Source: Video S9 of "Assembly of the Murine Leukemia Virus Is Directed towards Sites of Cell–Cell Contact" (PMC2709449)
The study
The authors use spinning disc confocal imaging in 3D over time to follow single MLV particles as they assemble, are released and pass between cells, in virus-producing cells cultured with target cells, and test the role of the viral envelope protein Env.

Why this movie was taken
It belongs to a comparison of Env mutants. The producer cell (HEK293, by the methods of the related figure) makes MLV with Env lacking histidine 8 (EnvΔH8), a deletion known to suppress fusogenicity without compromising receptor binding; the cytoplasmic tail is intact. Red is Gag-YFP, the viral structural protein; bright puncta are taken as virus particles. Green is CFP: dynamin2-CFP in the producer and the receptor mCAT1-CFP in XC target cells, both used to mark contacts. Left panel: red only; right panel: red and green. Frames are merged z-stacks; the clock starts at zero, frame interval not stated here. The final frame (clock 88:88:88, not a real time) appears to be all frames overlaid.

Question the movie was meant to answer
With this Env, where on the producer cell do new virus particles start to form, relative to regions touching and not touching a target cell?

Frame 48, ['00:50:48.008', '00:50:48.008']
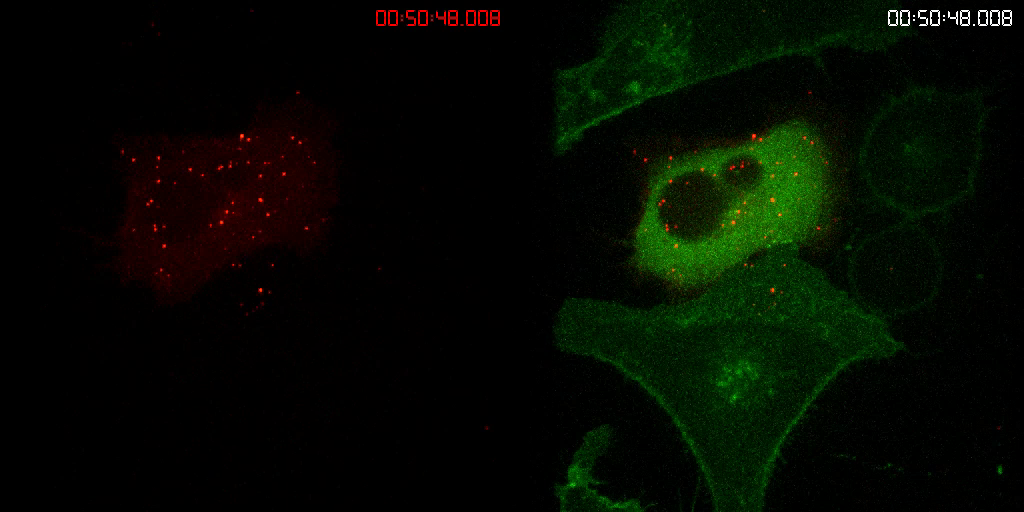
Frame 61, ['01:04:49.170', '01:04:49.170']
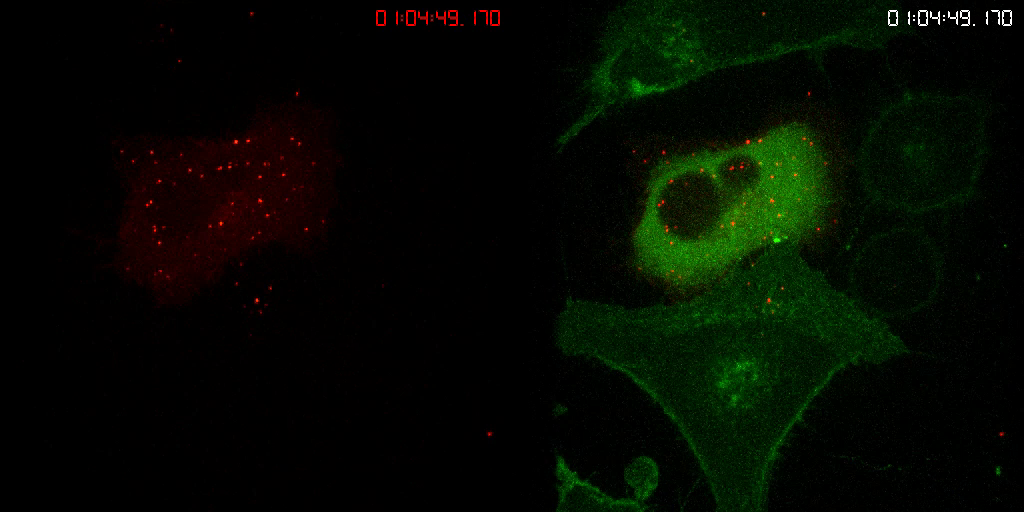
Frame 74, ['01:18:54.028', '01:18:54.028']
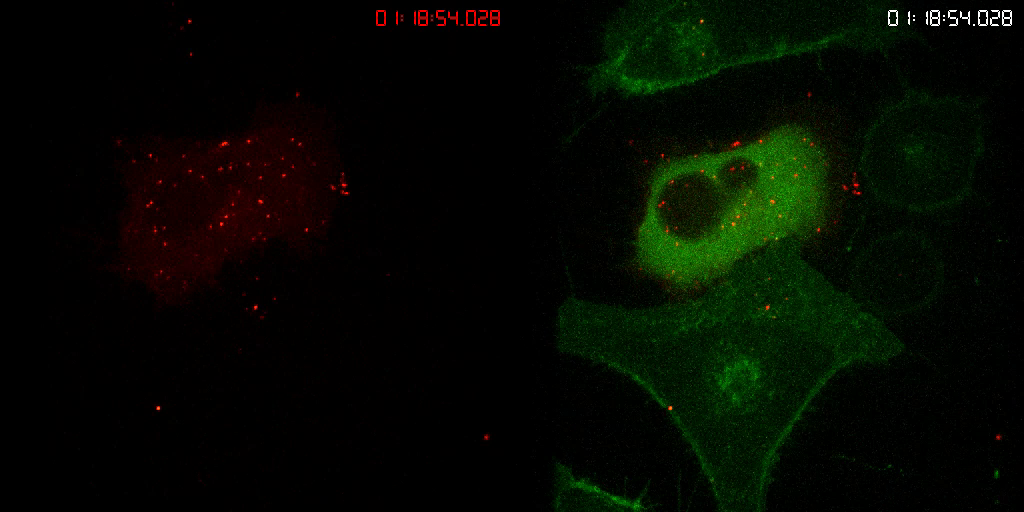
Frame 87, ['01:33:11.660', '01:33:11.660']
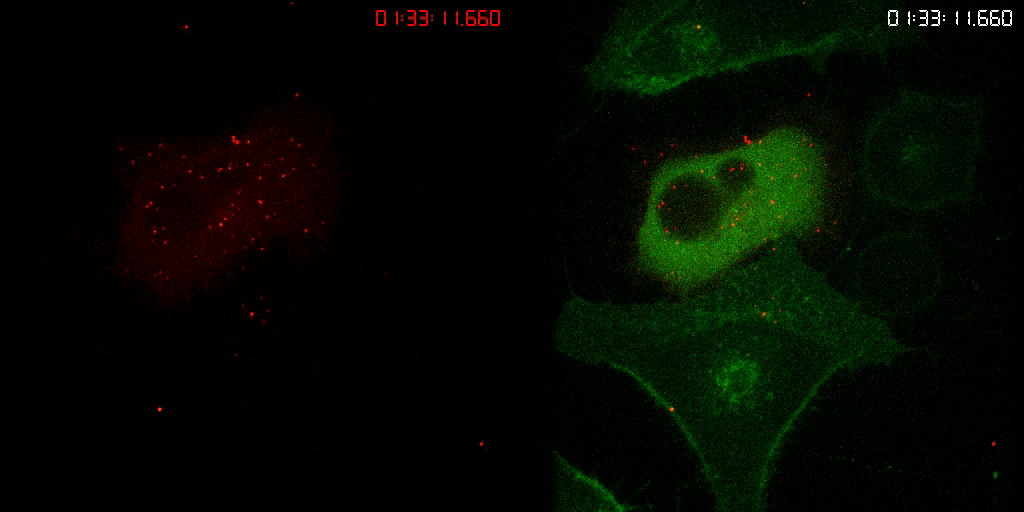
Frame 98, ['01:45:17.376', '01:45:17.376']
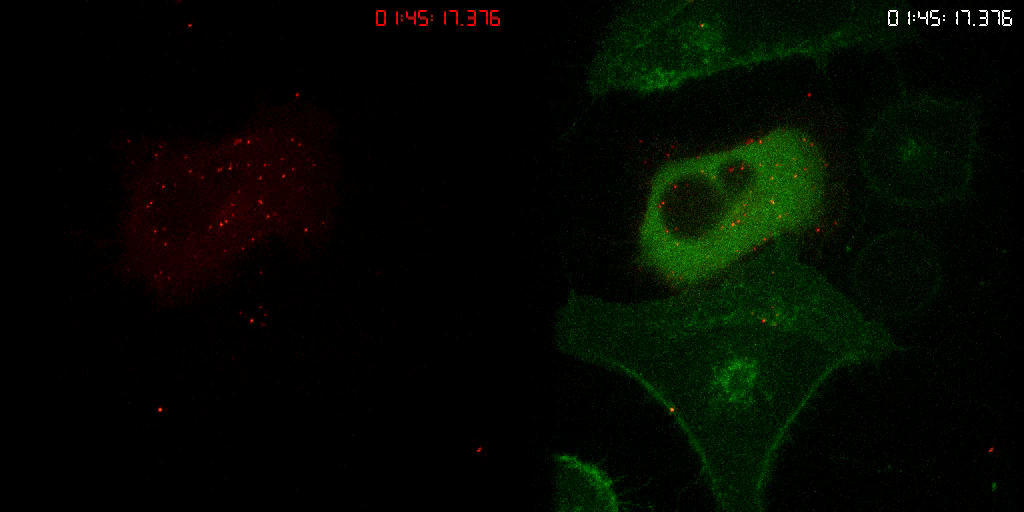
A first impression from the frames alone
CFP clusters cycle at a lasting contact, and Gag puncta rise as or after the cluster disperses. Seen: CFP patches are lost by about 50 min, regrow as bright lobes at 53-58 min and break up by about 69-74 min while the cells stay together. No bright Gag punctum builds during regrowth. One grows at the cluster site from about 66 min as CFP fades, and another grows nearby at about 80-90 min with no patch. Known: Env can cluster its receptor, and dynamin2 is recruited to membrane remodelling and uptake sites; both carry CFP here. Inference: clustering may prime the membrane or deliver Env before Gag nucleates, or clustering and assembly may exclude each other in time. With one cycle, chance is possible.

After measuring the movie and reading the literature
A virus contact patch fades, returns and fades
In one pair of touching cells, a bright contact patch vanished, came back and vanished again, and of four new virus particles timed nearby two began as the nearest part of the patch was shrinking and two had no bright patch beside them, which is too few to show that the patch controls when particles form.

First, what is missing: the claim needs many contacts, separate colours for dynamin2 and receptor, and start times tested against chance in EnvΔH8 cells. This movie gives one contact and one late cycle. The only chance test I could run, in a wild-type movie, did not support a link and was weak.

A virus-making cell touches a target cell, and a CFP patch marks the adhesion zone. The cycle the first reader saw is real in this one contact. The patch shrinks, is absent at frame 48, regrows to 94 pixels at frame 55, splits into lobes and is nearly gone from frame 65. CFP elsewhere in both cells is nearly steady then, and the cells stay apposed.

The Gag events are there too. In the red-only panel no punctum stands above noise during regrowth. One appears at the lower lobe at frames 62-65, while or just before that lobe fades, and later crosses to the target. Another grows from about frame 76 without a patch.

Two earlier starts were left out by the first reader. One, at frame 23, had bright clusters only some 15 pixels away. The other, at frame 27, began beside a bright lobe that dimmed over the next three frames; it was brightest when CFP nearby had returned. So 2 of 4 timed starts fit a rise as the nearest lobe shrinks, and 2 of 4 had no bright patch close by. Four events cannot separate a rule from chance. Strict exclusion is unlikely, since Gag and CFP were both high at frames 39-43, but exclusion at nucleation alone is untested.

In Video S3, at 26 author-marked contact starts, CFP fell by 15.5 units, inside the range for shuffled times (4.1 to 19.4 units down); 54% of sites fell. The sites also dimmed steadily throughout. I did not show that this measurement would find a known local dip, so it counts weakly.

The paper already reports the general order. Fig 12 plots patch accumulation, assembly while CFP is high, transmission, then down-regulation. Fig 4D plots CFP falling as Gag rises along tracks of particles leaving the patch. HIV work describes early, limited Env before Gag at T-cell synapses. What remains is one loss and regrowth without visible separation.

Ordinary remodelling of the adhesion zone is the likeliest account. Priming by the patch is possible and untested.

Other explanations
1. The patch primes the membrane or delivers Env, and Gag nucleates as that lobe shrinks (about 20%): fits 2 of 4 starts, and Fig 10 shows Env at such patches; Env was not imaged here, and 2 of 4 starts had no bright patch close by. 2. Clustering and assembly exclude each other in time (about 5%): P0b is at its brightest (frames 39-43) while CFP nearby is again 185-237, and CFP is high during assembly in Fig 12; but no start grew wholly beside an undiminished lobe, so local exclusion at nucleation is not ruled out. 3. An earlier faint P1 hidden under the cluster by compression or noise (about 10%): merged-panel red shows CFP texture; the left panel shows no punctum at frames 52-61. 4. Bleaching or focus makes the cycle: rejected by regrowth and steady cell CFP. 5. Puncta arrive rather than form: P1 and P2 brighten in place over 10 frames or more; P0a is less sure because other puncta crossed that site before frame 8.

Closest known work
Nearest, opened: PMC2709449 (source). Same: receptor/dynamin accumulation, then assembly, transmission and down-regulation (Fig 12), and CFP falling along particle tracks (Fig 4D). Different: Fig 12 cells separate and CFP is high in assembly. Left as new: one loss and regrowth of the patch without visible separation, in one contact, with EnvΔH8. PMC6334456 (opened at passages): HIV-1 T-cell synapses, limited early Env accumulation then Gag, Env perhaps transient; no dynamin or receptor patch. PMC3585150 and PMC11406925 (abstract openings only): HIV-1 Env at Gag assembly sites, no contact patch cycle.

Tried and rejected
Merged-panel red for start times (CFP texture leaks in; left panel used). Panel lag (best match at lag 0 in six sampled frames). Automatic tracks in the crowded contact before frame 20 (identities swap). Bleaching and focus. My first version called P0b a start beside a patch that stayed bright; rechecking a check shows that lobe dimming over frames 27-30, so the claim is withdrawn. Not run: lag statistics over many contacts, a positive control for the S3 test, a matched test in the other EnvΔH8 contacts (no movies provided), and separate dynamin and receptor colours (not in the data).

